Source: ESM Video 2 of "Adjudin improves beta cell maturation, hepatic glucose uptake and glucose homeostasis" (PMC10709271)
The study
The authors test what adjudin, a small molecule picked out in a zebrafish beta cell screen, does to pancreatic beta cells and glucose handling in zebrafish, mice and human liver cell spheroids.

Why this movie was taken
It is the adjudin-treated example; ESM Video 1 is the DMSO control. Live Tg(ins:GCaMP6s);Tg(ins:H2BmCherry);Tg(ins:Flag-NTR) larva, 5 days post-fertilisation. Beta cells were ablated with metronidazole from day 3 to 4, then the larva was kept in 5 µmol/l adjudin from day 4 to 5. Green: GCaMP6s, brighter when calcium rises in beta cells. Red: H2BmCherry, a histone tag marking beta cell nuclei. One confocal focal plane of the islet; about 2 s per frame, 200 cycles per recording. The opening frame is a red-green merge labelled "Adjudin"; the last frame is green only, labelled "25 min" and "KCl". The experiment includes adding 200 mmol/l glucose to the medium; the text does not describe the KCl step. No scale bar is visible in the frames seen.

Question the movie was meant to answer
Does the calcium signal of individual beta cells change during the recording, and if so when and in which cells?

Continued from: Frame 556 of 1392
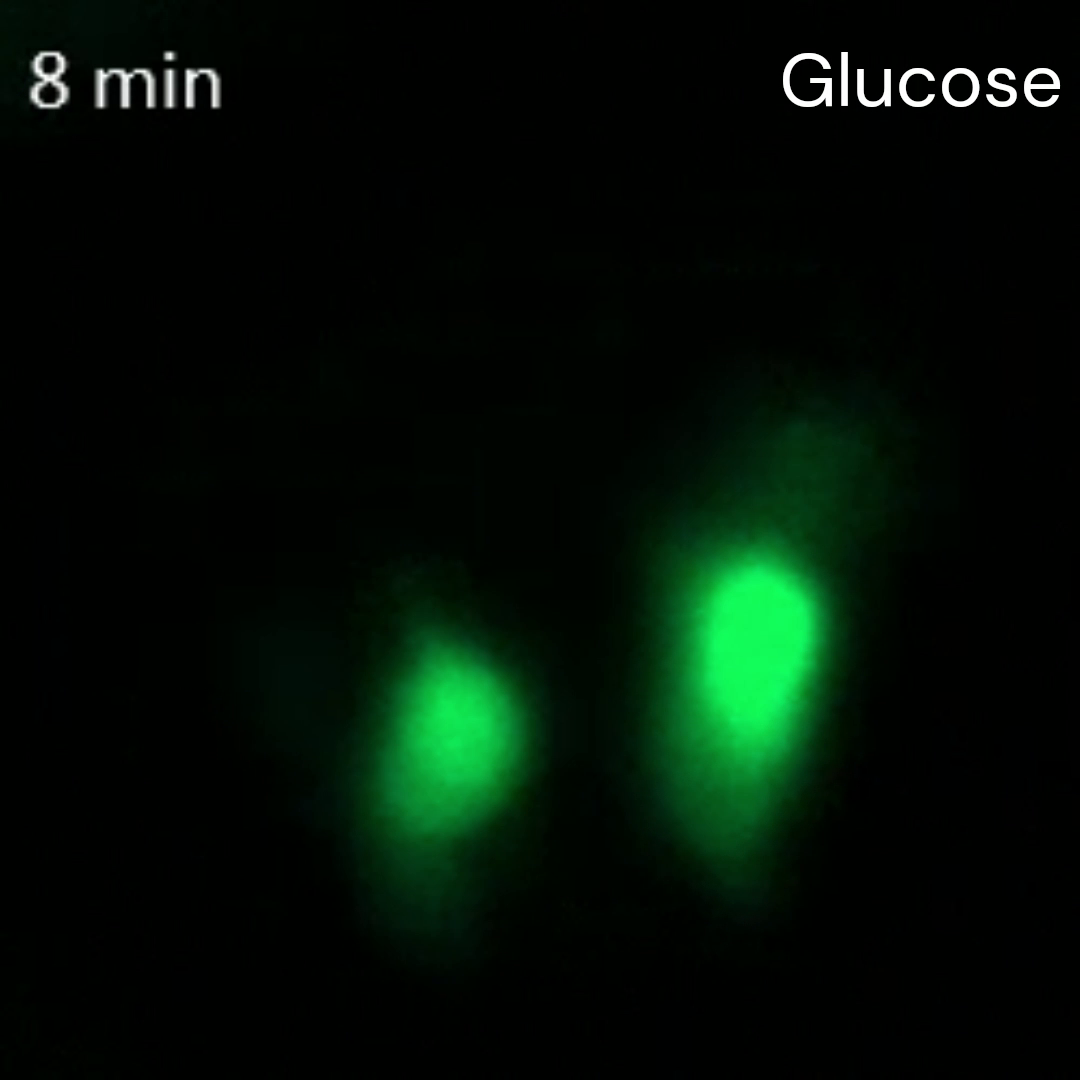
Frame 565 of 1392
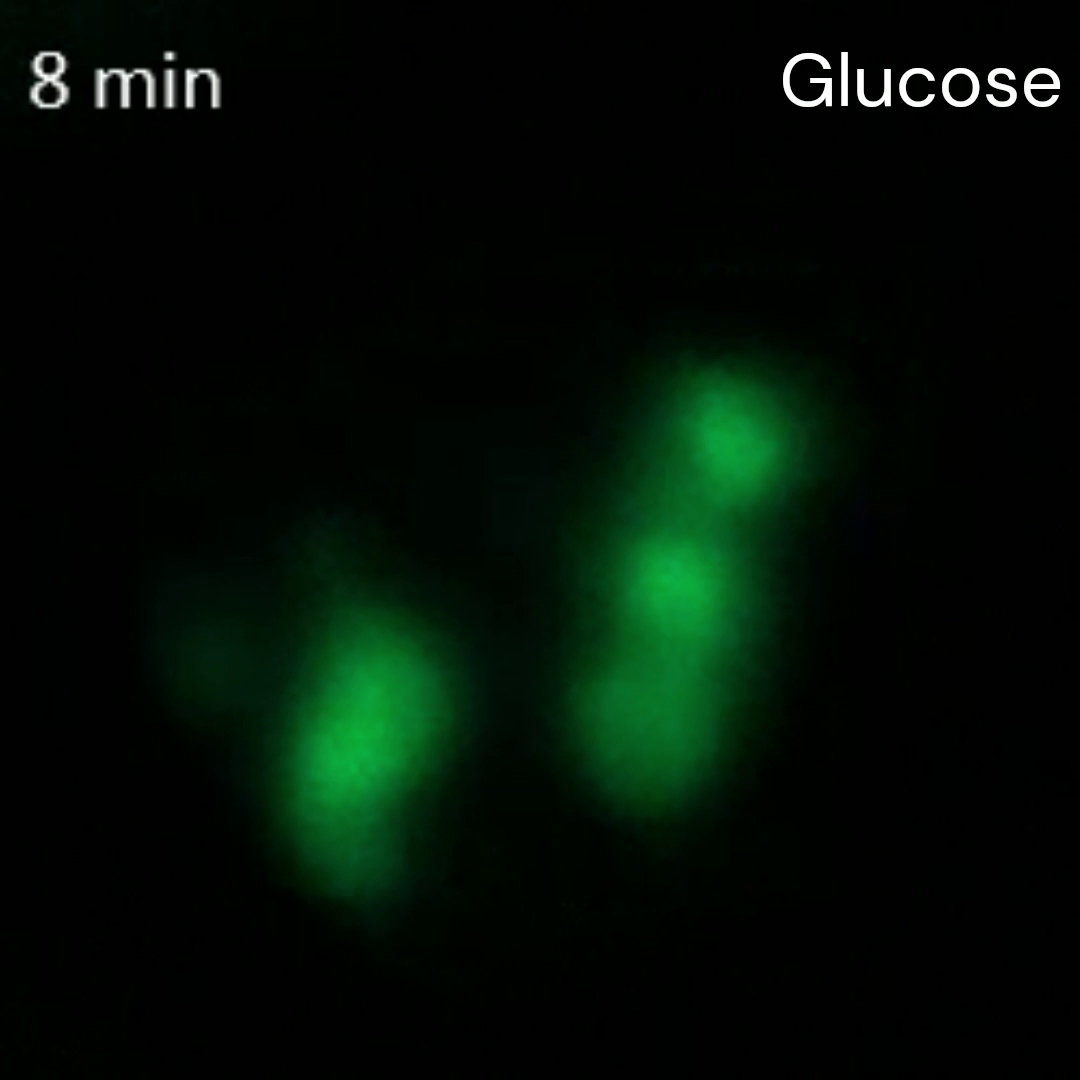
The islet moves in depth again, and the responder's calcium appears still raised although its brightness falls. In the first of two image steps, each about 7 s, its GCaMP6s drops out of saturation. Over the same step the rounded body above it, probably the originally strong cell, comes back into view, its lower neighbour becomes distinct, the cell across the islet dims and lengthens, and that cell's faint partner reappears. So many coordinated changes point to a new slice through the same cells.

In the second step the responder dims a little more while the body above it brightens and the cell across the islet holds, so the plane has probably drifted slightly further the same way. A partial calcium fall, with channels closing and pumps clearing the ion, could be hidden in this.

The useful comparison is with similar slices around the Glucose label. There the responder was only a dim bridge between its neighbours; here it is still two to three times brighter, while the cells above and below are not much changed. This supports a real calcium rise that outlasts the move, though its true size and duration stay uncertain.

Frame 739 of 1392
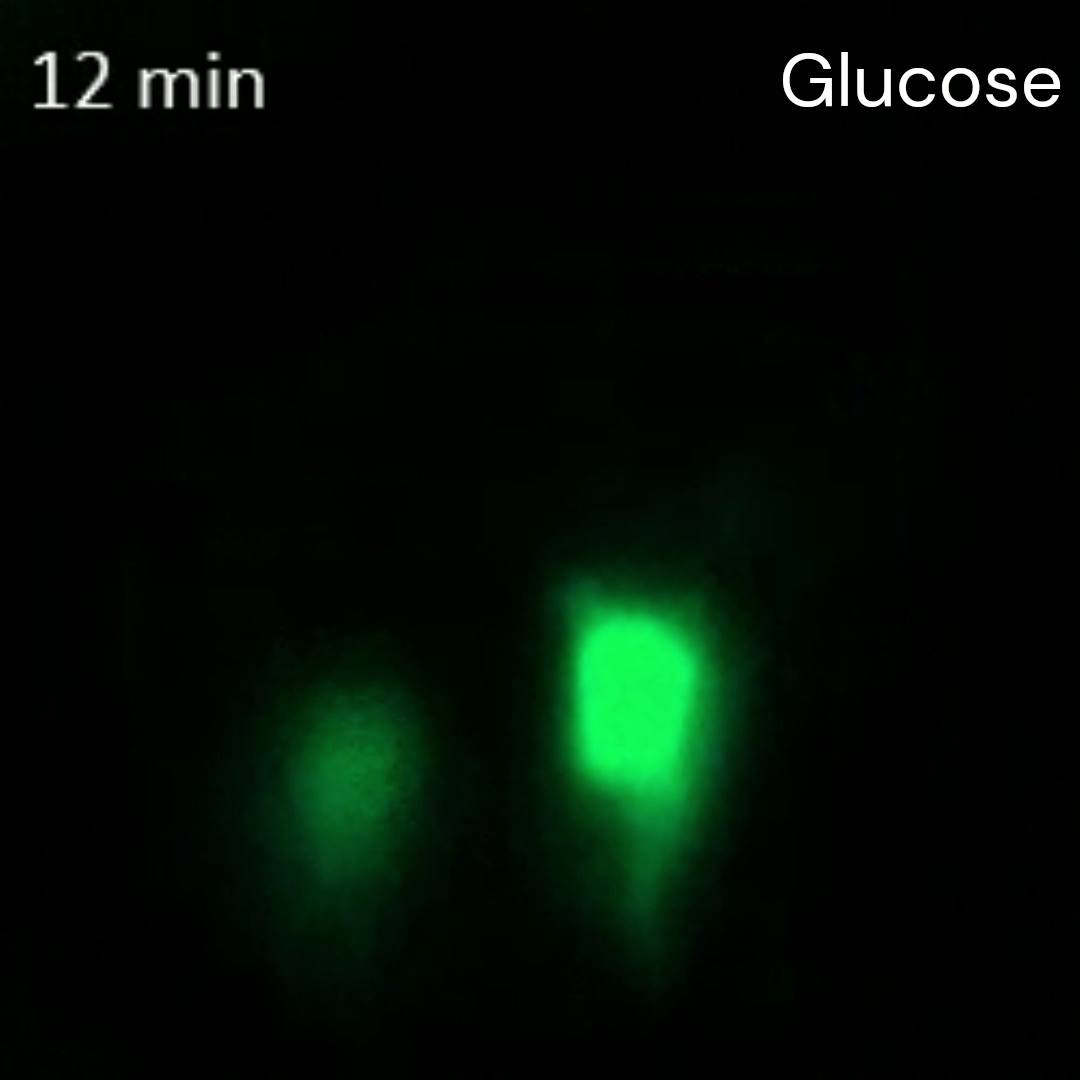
The responder shows a second, smaller rise and then a return to saturation, while the other visible cells stay nearly steady in glucose. For more than two minutes from about 9 min the plane barely moves: the upper cell, the originally strong one, and the pair's larger cell hold nearly constant GCaMP6s. The larger cell sits about half again above its level at 5 to 6 min, but its rise began before glucose.

At 10 min the responder's site more than doubles in about half a minute and fades over roughly the next minute, with only a small rise in its lower neighbour and almost none elsewhere. Because the cells around it do not change, a calcium transient at the edge of this slice is more likely than drift.

By 12 min the larva has shifted in depth. In the first shifted image the upper cell's remnant, the responder and the lower neighbour still lie in line, and the responder is the saturated one; in the next, the upper cell and the pair's faint partner are gone and that cell alone blazes, with a tapering tail. It is about twice as bright as in similar slices just after the Glucose label, so high calcium is likely. Activity confined to one cell would suit weak coupling in a sparse islet.

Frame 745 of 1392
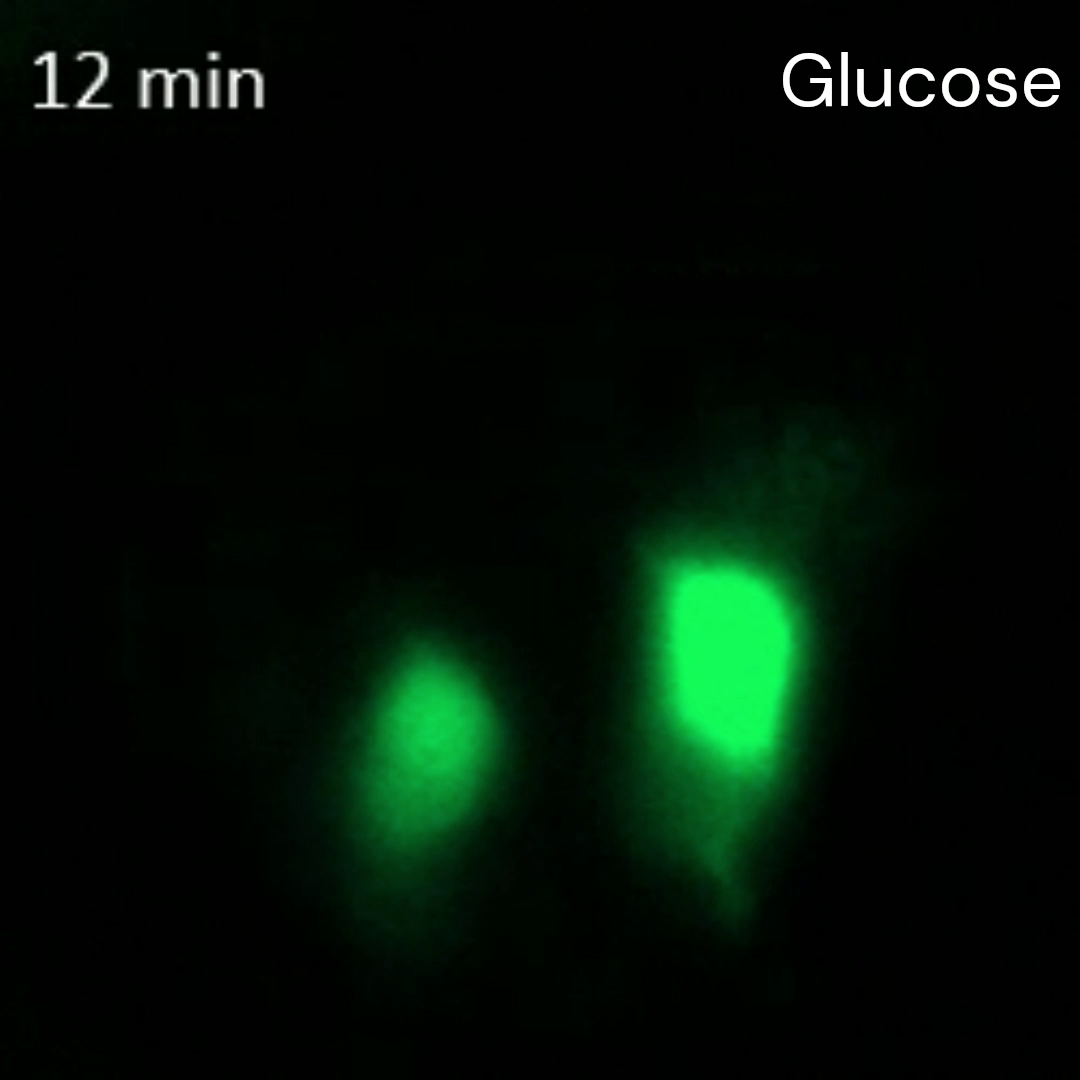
The islet shifts again between two successive images, about 7 s apart, so the one apparent new response, a brightening of the cell across the islet, is more likely a new slice through that cell than calcium entry. Its GCaMP6s nearly doubles and its outline sharpens just as both cells move together with nearly the same spacing, the bright cell's tail changes shape, and a dim haze appears above that cell. Voltage-gated channels can raise calcium this fast, so a real rise could be hidden in the move.

The intense cell stays saturated on both sides of the step. The haze lies where the originally strong cell should sit relative to the responder, which agrees with the image in which this cell first saturated in line between its two known neighbours. The intense cell is therefore very probably the responder, holding high calcium through a change of depth; abundant sensor would add to its brightness.

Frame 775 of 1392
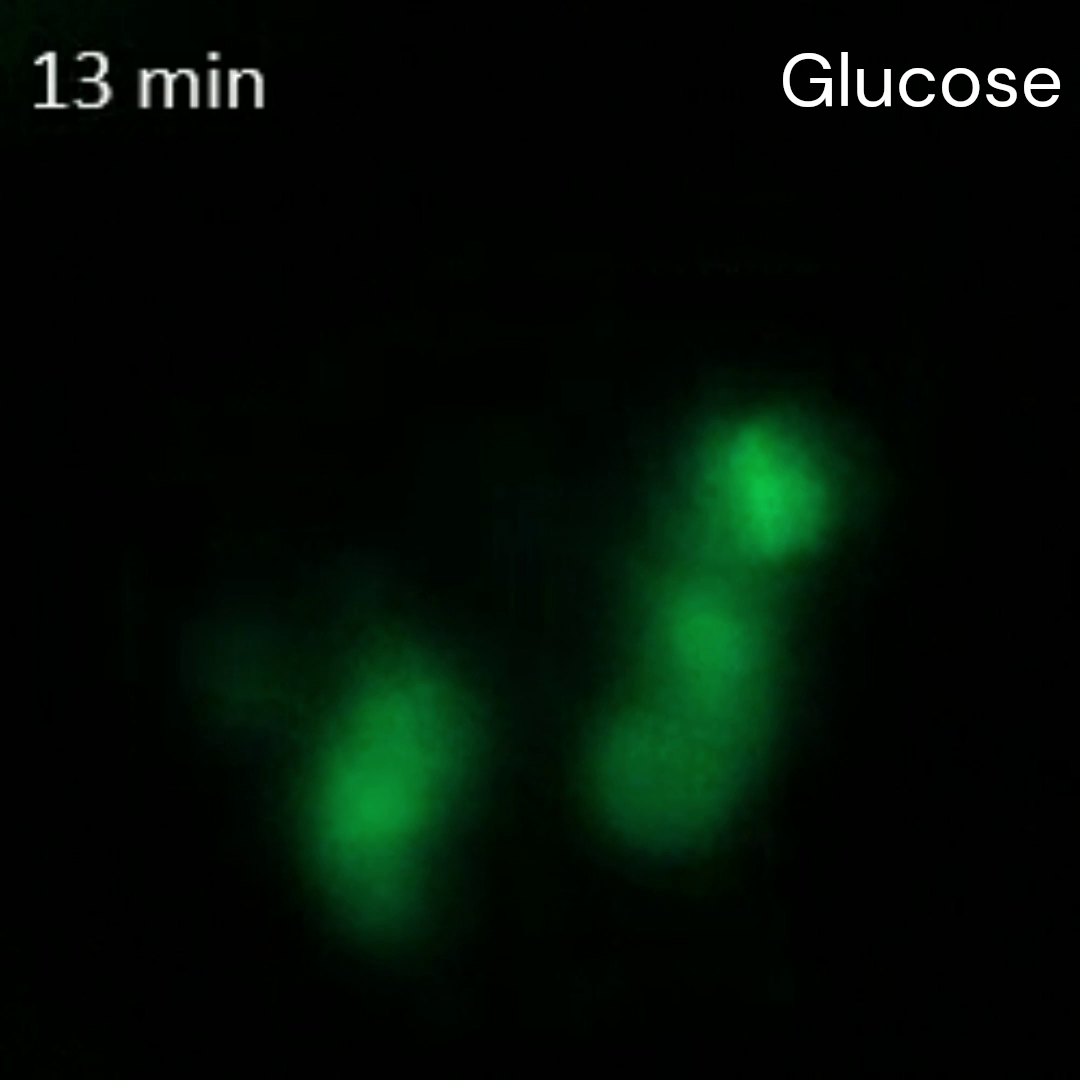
The islet most probably shifts in depth again, and the intense beta cell is revealed as the responder. Its GCaMP6s stays saturated for most of the interval while the islet jitters sideways. Then, over roughly 15 s, the saturated area shrinks to a small core and becomes a moderate body between the returning upper cell and the rounded lower neighbour. Meanwhile, the cell across the islet dims and lengthens, and its faint partner reappears.

The same set of changes accompanied the responder's fade near 9 min. Closing channels and calcium pumps could lower GCaMP6s this quickly, but would not bring neighbours into view, so much of the fall is a change of slice.

This does not mean that the cell is bright whenever the plane cuts it well. Just after the Glucose label similar slices showed it only moderately bright, and in the slice reached now it is still about twice its level before the first rise. A second episode of raised calcium in glucose, partly masked by the depth change, fits best; whether glucose drives it or the cell fires spontaneously remains open.

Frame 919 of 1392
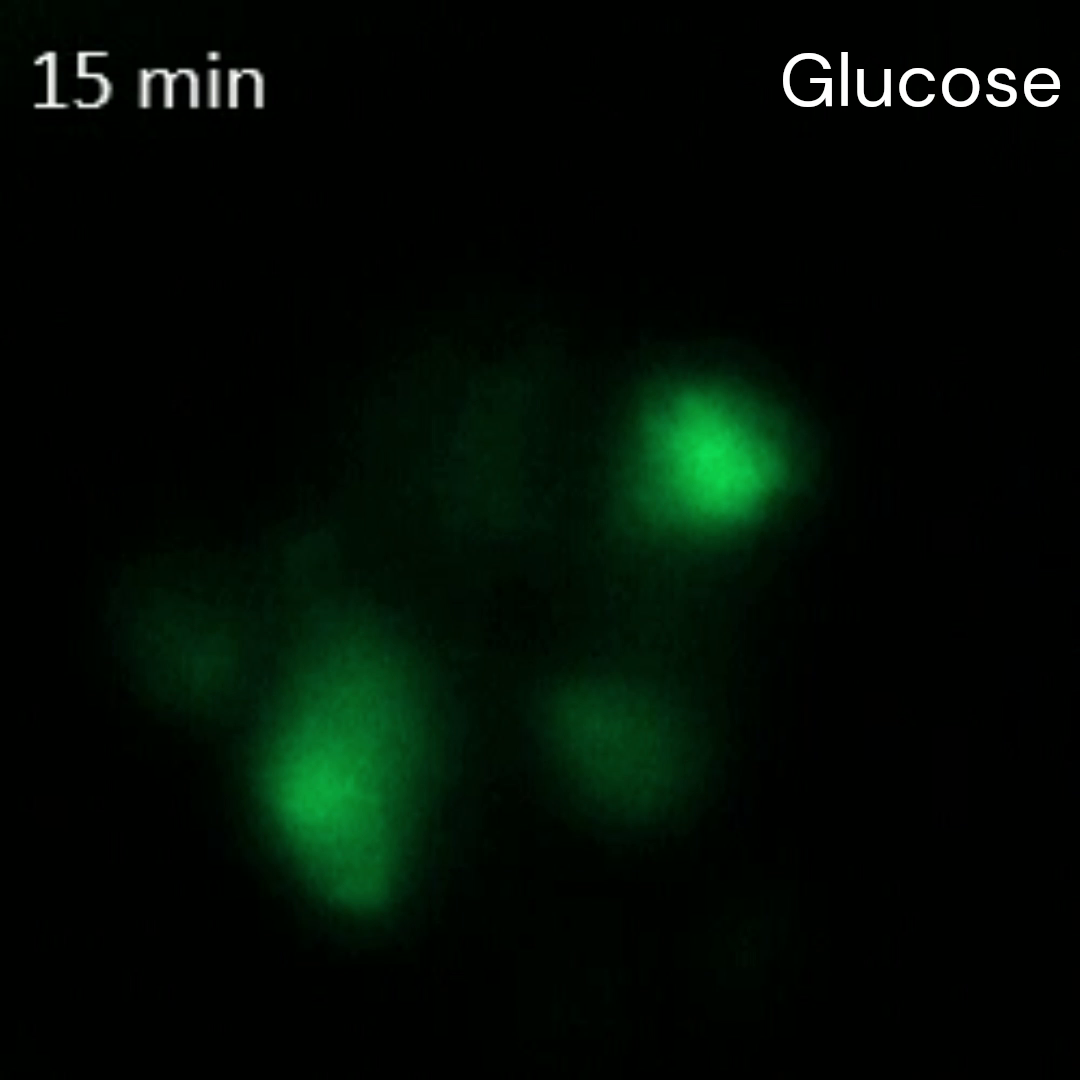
The beta cells show no clear sustained rise through about two minutes of glucose in a nearly steady plane, apart from a faint signal growing near the silent cell. The islet first finishes its depth shift: within half a minute the responder disappears, its lower neighbour dims, the upper cell, the originally strong one, becomes broad and bright, and the pair's faint partner returns. This resembles the plane seen before glucose, with the same ranking, so lasting differences in resting calcium or sensor level still explain it best.

The upper cell then holds almost constant GCaMP6s until 15 min and the pair's larger cell declines only slightly, without visible slow oscillation. Brief spikes could escape notice, and the responder cannot be judged while out of plane.

Near 14 min a very faint haze emerges between the upper cell and the pair, close to the silent H2BmCherry-positive nucleus. It more than doubles in under a minute while the upper cell, the faint partner and the lower neighbour hold steady, so a small calcium rise in that cell is plausible. It then fades partly as the pair's larger cell broadens, its partner dims and the lower neighbour brightens, a depth shift that prevents any judgement of how it ended.

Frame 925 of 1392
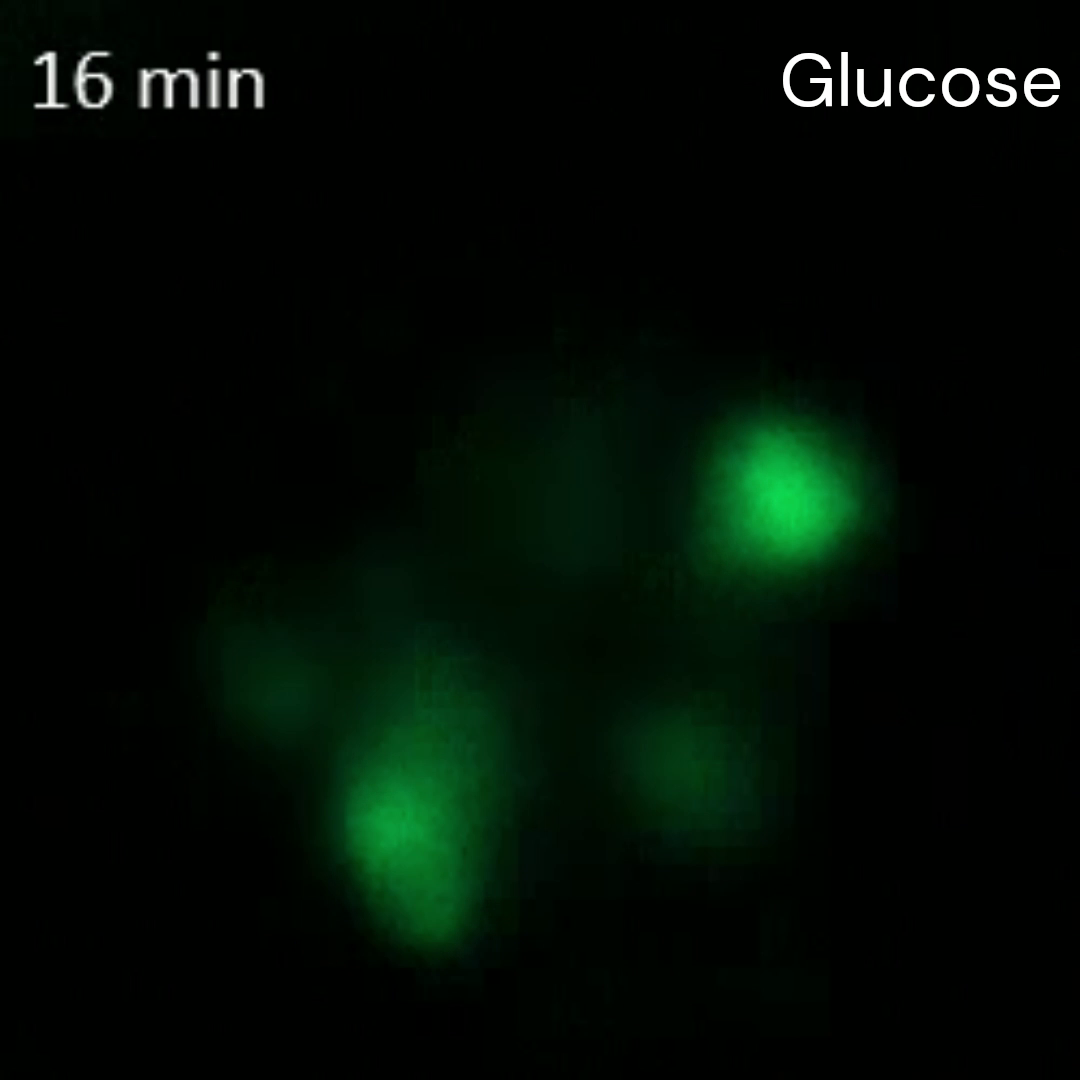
The whole islet slides sideways within about 6 s as the label reaches 16 min, and no beta cell shows a calcium rise. The upper cell, the pair's larger cell and its faint partner move the same way by similar amounts, so the larva has shifted or the field was re-centred; cells do not migrate this fast. The upper and larger cells keep nearly the same GCaMP6s intensity, which supports steady calcium in both, although brief spikes could be missed.

The lower neighbour dims and appears smaller, undoing its slight brightening at 15 min. Calcium clearance could do this, but a small tilt or depth change that moves this cell out of the plane is simpler, because its outline shrinks as well.

The very faint haze travels with the cells, so it probably comes from islet tissue rather than fixed background. It may be the silent H2BmCherry-positive cell or out-of-focus light from a deeper one, and it has not clearly brightened.

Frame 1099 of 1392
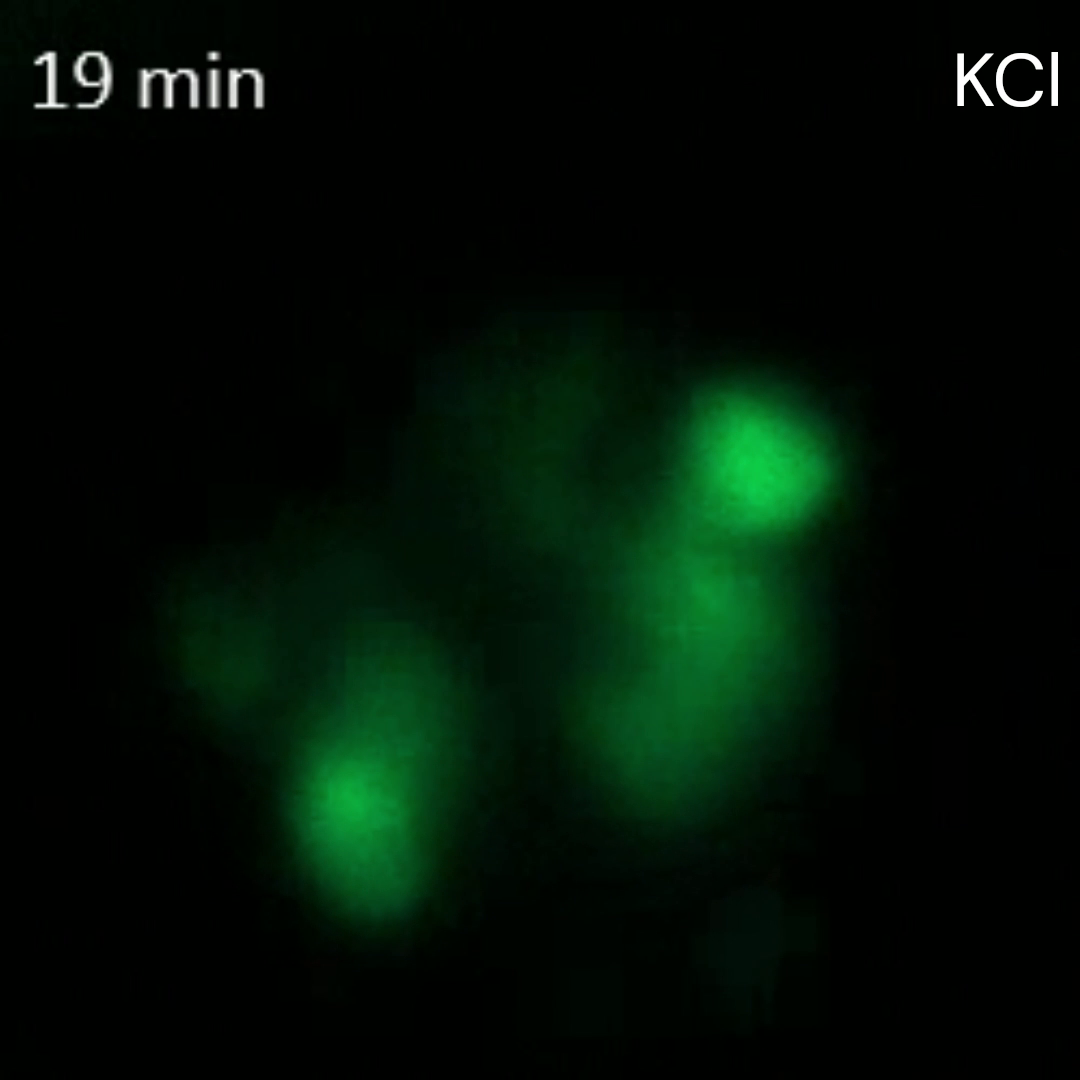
The islet moves in depth again, then settles, and after KCl the responder, its lower neighbour and the pair's larger cell brighten together, probably the start of a calcium rise. The upper cell nearly vanishes and the pair's faint partner is lost during minute 16, then both return over the next minute. While they are away, the responder's site shows only a dim, elongated profile. Similar slices held a saturated cell at 8 and 12 min, so its brightness then reflected high calcium and not just a lucky plane.

The responder's site brightens and fades once more before 18 min while the upper cell and the pair's faint partner hold, resembling the transient at 10 min. The haze near the silent cell also returns, slightly brighter than at 15 min, before KCl is added.

KCl should depolarise every beta cell it reaches and open voltage-gated channels. From about half a minute after the KCl label the responder's site roughly triples by 19 min and the larger cell gains about half, while the upper cell falls only slightly. The earlier transient shows that this site can brighten without KCl, so the first part of the rise is not yet conclusive; the larger cell joining in this time favours potassium.

